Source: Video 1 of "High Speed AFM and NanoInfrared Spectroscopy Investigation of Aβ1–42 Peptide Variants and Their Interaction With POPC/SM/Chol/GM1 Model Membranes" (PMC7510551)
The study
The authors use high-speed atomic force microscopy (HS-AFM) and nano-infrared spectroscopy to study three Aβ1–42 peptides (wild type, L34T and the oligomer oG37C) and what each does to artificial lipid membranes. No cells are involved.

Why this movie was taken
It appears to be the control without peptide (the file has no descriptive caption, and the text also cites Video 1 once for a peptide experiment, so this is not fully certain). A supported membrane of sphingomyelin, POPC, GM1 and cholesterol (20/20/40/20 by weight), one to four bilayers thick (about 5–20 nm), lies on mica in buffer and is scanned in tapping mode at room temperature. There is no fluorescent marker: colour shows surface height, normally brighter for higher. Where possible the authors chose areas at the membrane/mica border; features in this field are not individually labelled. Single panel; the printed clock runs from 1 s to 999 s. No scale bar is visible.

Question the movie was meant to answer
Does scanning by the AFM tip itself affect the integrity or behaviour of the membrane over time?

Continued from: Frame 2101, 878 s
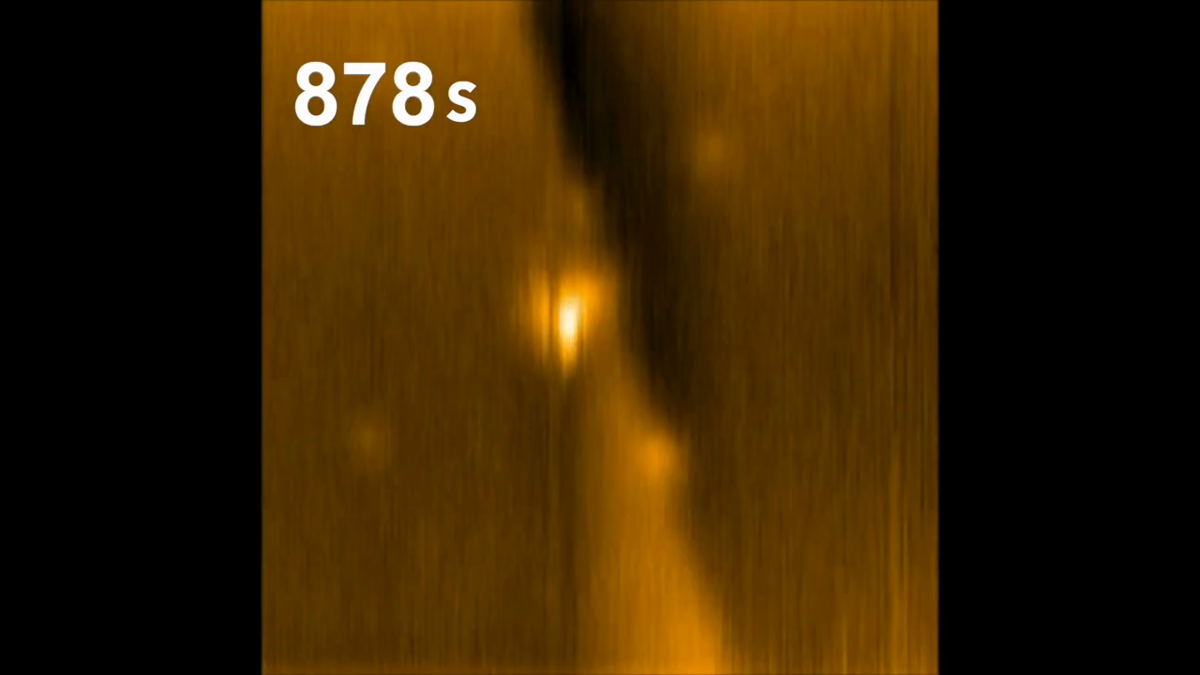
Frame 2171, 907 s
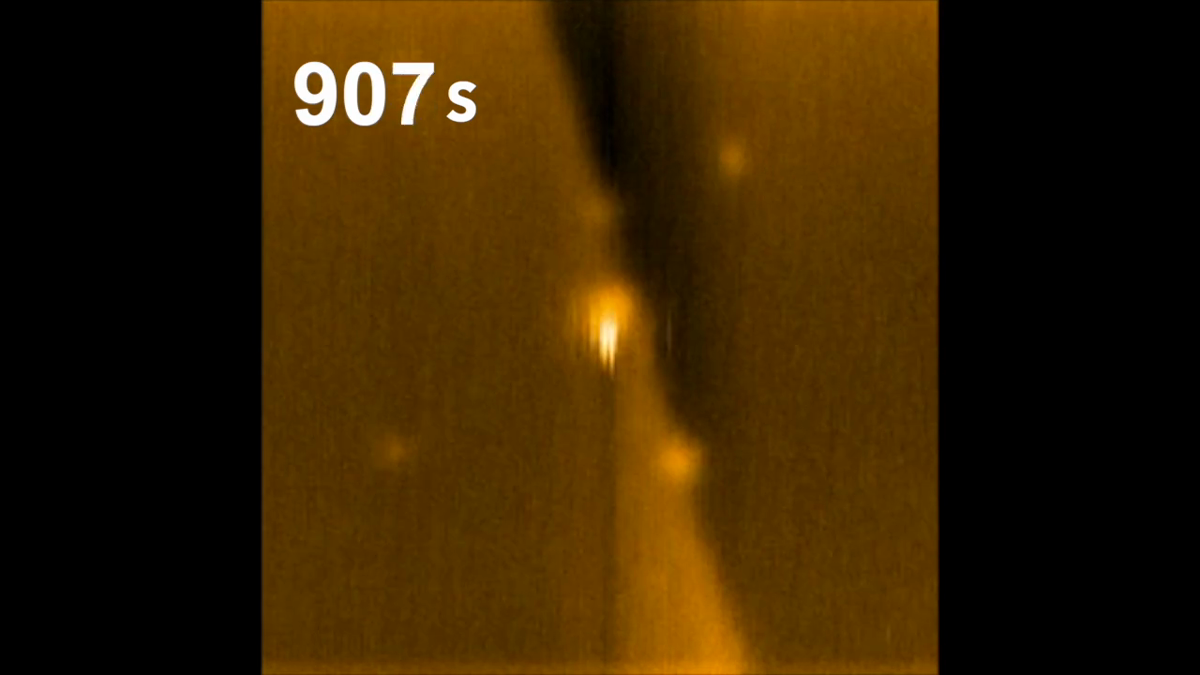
The membrane holds its edge while the tip's view of it improves. Between 888 and 893 s the streaks over the lower ground largely clear, and all the particles soon look narrower, so the tip or its feedback recovered. The upper particle's second lobe fades over the same period, so that lobe was probably poor tracking rather than the rocking vesicle I offered as one option at 878 s.

Loose lipid still shows at the rim in these cleaner scans. The shoulder juts out as a ragged flap at 898 and 903 s, then appears at 907 s as a small bump with the rim set back below it. Flecks also return just off the edge beside the upper particle, on scan lines that miss its peak, supporting a mobile scrap or flap.

The upper particle wavers but ends closer to the rim than drift explains, so it may be tethered loosely. The other particles and main rim shift together, with no hole or retraction.

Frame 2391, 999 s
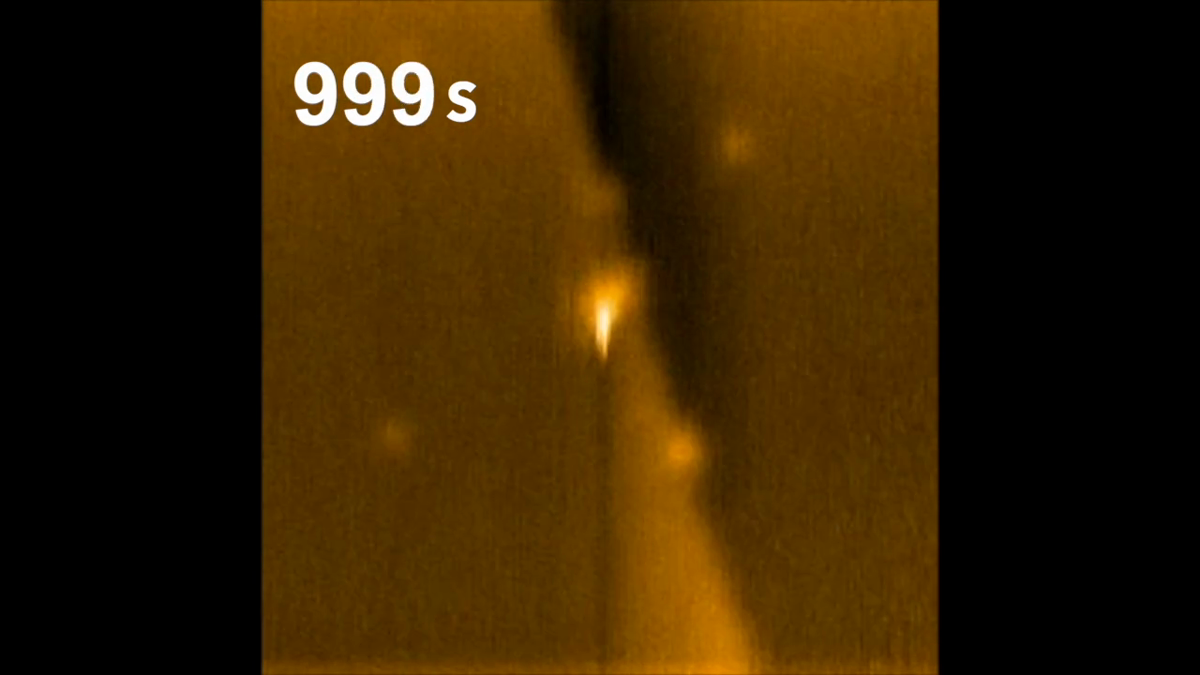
The membrane ends the recording as a continuous sheet, with adhesion and line tension still balanced at its edge. From 907 to 999 s, the main rim, lower border particle and faint particles on either side keep nearly the same spacing as they drift, and no hole opens.

The shoulder keeps flexing: it is streaky at 924 s, flattens by 969 s and stands out as a step again by 984 to 999 s. The upper particle leaves a strip of sheet outside it at 954 and 969 s, then broadens back to the rim. These reversals still fit a loosely held flap beside a soft particle, though tip tracking may contribute. On average the shoulder's rim remains about 1% of the field width farther out than between 60 and 111 s, although the tip now images the particles at least as sharply as then. A small amount of lipid has therefore probably stayed there.

Over nearly 17 minutes, scanning has caused no visible tearing or sustained retraction here. Tapping may stir the loose edge, but without an unscanned comparison, spontaneous motion cannot be excluded, and line levelling could hide slight thinning. If this is the control, such local flexing alone would be weak evidence of peptide action elsewhere.

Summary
This cell-free membrane is a stack of sphingomyelin, cholesterol, POPC and GM1 bilayers on mica. Line tension at the free rim favours a short, smooth edge, while adhesion to the mica resists retraction and can drive spreading. Between about 20 and 41 s the rim seemed to advance past the particles by about 1% of the field width. Isolated particles on both sides broadened over the same seconds, so a blunter tip probably explains much of it. The main rim and particles then kept their spacing to within about 1% of the field width through 999 s, apart from drift and scan distortion. Adhesion and line tension therefore probably stayed close to balance.

The restless part was mainly a short stretch around the upper border particle. Flecks appeared from 4 s, and a shoulder and strip of rim extended, notched and smoothed repeatedly. From scan to scan the shoulder moved more than twice as much as rim elsewhere, and it kept its position for only a few two-second scans, so no regular cycle is shown. Loosely held lipid or a tethered flap fits best. Beneath this the shoulder gained about 1% of the field width by eleven minutes and kept it. The sheet particle's apparent jump at 52 s, the apparent new lipid at 736 s and the compressed view at 743 s all fit shifts of the scan area, not membrane events.

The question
Partly. Nearly 17 minutes of scanning caused no visible hole, tear, particle loss or sustained retraction. Comparing 1, 111, 643 and 999 s shows this best. The paper's other movies show what membrane loss looks like on this instrument: in Videos 2 and 3, after an interruption that may be the injection, dark gaps widen and nearly all the sheet is gone by about 180 to 250 s. In Video 4, labelled as an L34T injection, a rim survives to about 3000 s. Nothing like the losses in Videos 2 and 3 happens here, and no such interruption appears, which supports this file being the control without proving it.

The tip's effect on behaviour remains unresolved. Tapping may have stirred the loose rim or helped the small gain at the shoulder, but there is no unscanned region or change in force for comparison. The tip itself changed: it blunted near 24 s, tracked poorly from about 750 to 888 s with a brief recovery, and then improved. Line levelling could hide slight thinning, and one field cannot represent every membrane.

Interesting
First, the rim beside the upper particle moves within seconds. The particle may be a soft vesicle or aggregate tethering a lipid flap. I am moderately confident that something loose is there, since a bump also came and went near the lower particle at 342 s, but less so about the tether, because tall objects disturb tip tracking. In another system, high-speed AFM pulled apart even the very tight single bond between streptavidin and biotin under gentle scanning (PMC7496922), so stirring by the tip is plausible. Fast scans of the same line, reversed scan direction and varied tapping force would help.

Second, the early advance stopped. If any of it was real, lipid may have spread until its supply ran out or the rim was pinned. My confidence is low. Fresh tips, checked on a calibration sample, and sparse imaging against continuous scanning would separate spreading from tip effects.

Third, no distinct domains are resolved. A related sphingomyelin, cholesterol and GM1 membrane on mica was also flat and uniform when fresh, and formed domains, with sphingomyelin inside and GM1 outside, only after 24 h at 37 °C (PMC5449048). The sheet may be one mixed phase, or domain height differences may be hidden by the large border step or by stacking. Confidence is low. Mapping stiffness and adhesion well inside a single bilayer, or fluorescent lipid probes followed over hours and across temperatures, would test this.

